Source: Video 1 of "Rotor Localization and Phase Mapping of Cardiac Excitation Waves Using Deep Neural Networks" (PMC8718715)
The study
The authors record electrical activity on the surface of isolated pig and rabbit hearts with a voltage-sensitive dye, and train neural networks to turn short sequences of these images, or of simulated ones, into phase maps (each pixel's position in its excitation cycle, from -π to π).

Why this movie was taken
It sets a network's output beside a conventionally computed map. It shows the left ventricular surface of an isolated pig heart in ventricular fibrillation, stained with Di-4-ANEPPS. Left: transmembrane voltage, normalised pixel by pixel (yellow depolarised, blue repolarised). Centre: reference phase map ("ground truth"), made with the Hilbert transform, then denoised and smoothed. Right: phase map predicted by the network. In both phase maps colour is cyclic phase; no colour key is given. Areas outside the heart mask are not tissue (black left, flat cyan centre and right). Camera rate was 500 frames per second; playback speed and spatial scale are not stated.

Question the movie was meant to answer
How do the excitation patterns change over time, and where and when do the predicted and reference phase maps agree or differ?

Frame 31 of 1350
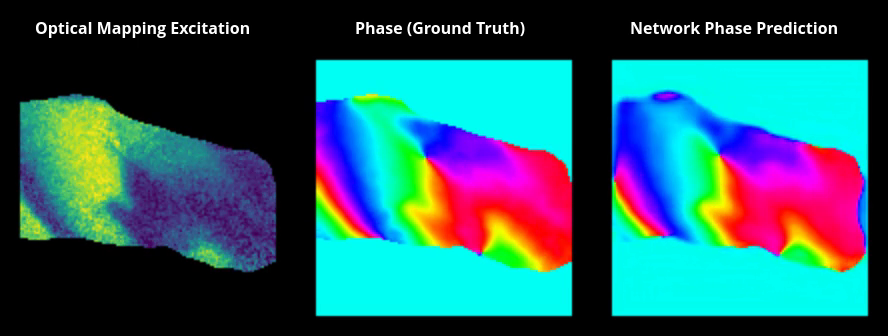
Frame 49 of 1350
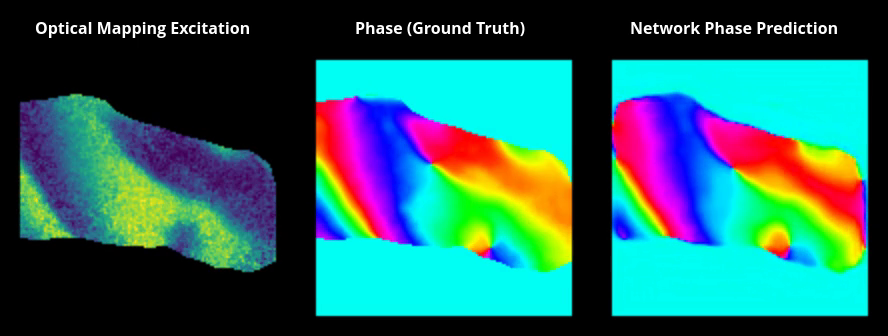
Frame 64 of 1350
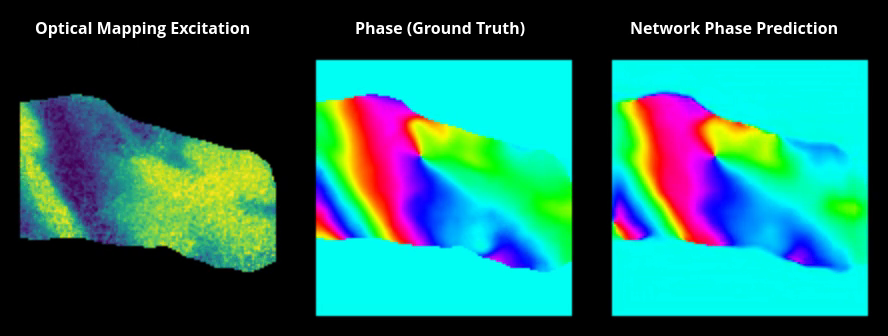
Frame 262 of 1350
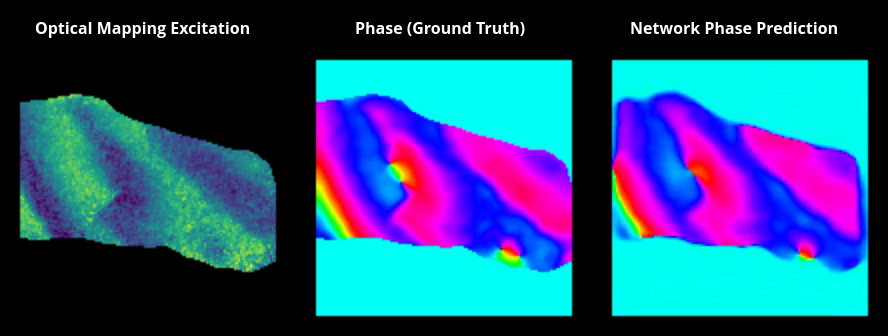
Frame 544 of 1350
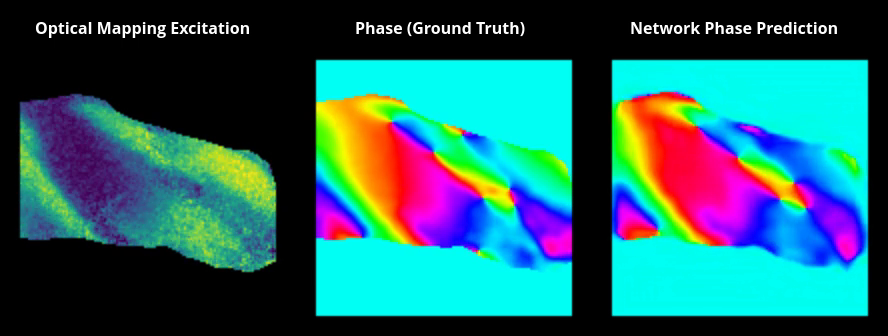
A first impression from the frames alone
A small front notch marks the later pivot site long before block appears there. Seen: at 31 the advancing front is notched low in the near half. It is notched close to the same place at 154, 193, 385 and 501. The front stalls there at 262, and a long-lived pivot sits there from about 844 to the end. The summary reports that pivots of both senses use this site; the added point is that a delay which fully healed at 31 preceded the block by some 230 frames. Established: local slowing from weak coupling or source-sink mismatch can become block when waves arrive early. Inference: notch depth might predict where pivots will anchor.

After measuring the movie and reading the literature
Weak spot slows waves before anchoring a rotor
In one fibrillating pig heart, electrical waves were delayed at one small spot from the first wave shown and rotating waves later sat there, but only one of about three such repeatedly delayed spots became a long-lived pivot, so early delay is not shown to predict where rotors settle.

The predictive part of the idea was tested and came out against it, so it is stated first. Of about three spots delayed in all of the first three waves, one became a long-lived pivot. Of six later dwell peaks, one had early delay in the top 5%; four others lay between the 46th and 80th percentile and one could not be measured. Across the map, delay and later dwell correlate at 0.20, and randomly shifted maps do as well 25% of the time; dwell-weighted delay gives p 0.07. Raw slowness and phase gradient gave nothing either. The rabbit movie did not repeat it, though that test is weak.

The observation itself holds, at one site in one heart. In raw voltage the advancing wave is cut by a sharp notch from about frame 22; it closes by about 40-43 and returns in the next three waves. Crossing it took 12-15 frames in 4 of 4 early waves, against mostly 6-8 in segments above and 8-11 below. The reference map has no singularity within 8 pixels before frame 240, although the network map has a few from 205. A rotor of one sense then sat there in 57 of 86 sampled frames (240-500), and one of the opposite sense in 166 of 170 from 844 on.

Block came with an early beat: upstream intervals were 62, 63, 57, then 46 frames. It ran well above the notch, through tissue with normal early conduction, and the notch marks its lower end. Slowing at short intervals was not special to the notch: a segment above slowed as steeply. What is particular to the site is extra delay at ordinary and long intervals, and its use by both rotation senses. A fixed weak patch fits best. Its cause (fibre boundary, vessel, weak coupling) is untested, because no anatomy or pacing is available, and a functional origin remains possible. The signal there was somewhat weak and noisy before block, so an optical contribution cannot be excluded.

The source paper uses this recording to compare phase maps; Fig 6, the figure tied to this video, and the text examined do not report the notch. The nearest known result is in human atria, where rate-dependent slowing sites hosted 94.1% of confirmed rotational drivers; pivots co-locate with uneven conduction, and anchoring by fibrotic regions is well modelled. What is left as new is a single-site ventricular case, read passively. A real notch and a plausible weak spot, not a rule.

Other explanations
1) General rule (notch depth forecasts anchoring sites): tested, not supported; about 8%. For: the recurrent notch at (75,46) had by far the most later singularity frames within 6 px (198). Against: the other two spots recurring in waves 0-2, near (48,75) and (73,114), had 34 and about 31; early peaks (47,5) and (62,24) had 4 and 6; two larger peaks, (33,45) and (91,84), near edges, had 20 and 3. Of the other five dwell peaks, four had early delay at the 46th, 80th, 71st and 57th percentile and one could not be measured. Rho 0.20, shift-null p 0.25; dwell-weighted delay p 0.07. Early phase gradient: rho -0.24, p 0.85 (weighted p 0.46) for 840 onward; p 0.28-0.30 for all after 245.
2) Purely functional: early waves share a path and a repolarisation gradient; block needed a short interval and slowing also occurred above the site. Against: delay persists at 72-frame intervals and both senses use the place. About 25%.
3) Optical or normalisation artefact (vessel, furrow, weak signal): noise 90th and amplitude 19th percentile before block. Against: the front is displaced over tens of pixels in raw voltage and traces on both sides are offset in time. Sole cause about 7%; a contribution is possible.
4) Intramural boundary or collision seen only as its surface trace: cannot be tested with surface imaging; could underlie the best explanation.

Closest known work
Nearest: PMC6317307 (opened). In human left atrium, sites of rate-dependent conduction slowing mapped by pacing hosted 94.1% of confirmed rotational AF drivers, specificity 77.9%. Same: slow sites coincide with rotation. Differs: atrium, 18 patients, basket catheter, paced mapping. Left as new here: one site in pig ventricle, seen passively within one fibrillation recording before the rotor appears.
PMC11481322 (opened): conduction-velocity heterogeneity co-locates with pivot points (151/168) in human atrium; models link slowing to rotational activity. Differs as above.
PMC6319787 (opened): simulated scars create wavebreaks and anchor rotors, sometimes of opposite sense; it cites anchoring at small arteries or connective bands. Differs: model, large scars, no precursor delay.
PMC3817246 (abstract opening only): source-sink dispersion reshapes wavefronts, with slowing and block, in simulation.

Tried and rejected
Map-wide delay v dwell with shift null: not significant. Early phase gradient in pig and rabbit: not significant; it puts the pig site at only the 89th (maximum) or 78th (median) percentile, so it is a weak detector of a case plainly visible. Raw slowness in waves 0-3: rho with late dwell -0.17, -0.11, 0.01, 0.01, against the claim; a smoothed residual delay gave 0.43, 0.32, 0.28, 0.26, but without a null. Rate dependence as a special feature of the notch: rejected, because a segment above slows as steeply. Ten-pixel step map: recurrent steps include (81,43), with 131 later singularity frames within 8 px, but also (53,62), with 31, and the site itself is not the strongest. Activation maps grown from one seed fail once re-entry is present; used only for early waves and the block map. First mask failed and was replaced; first rabbit script ran out of memory and was redone.

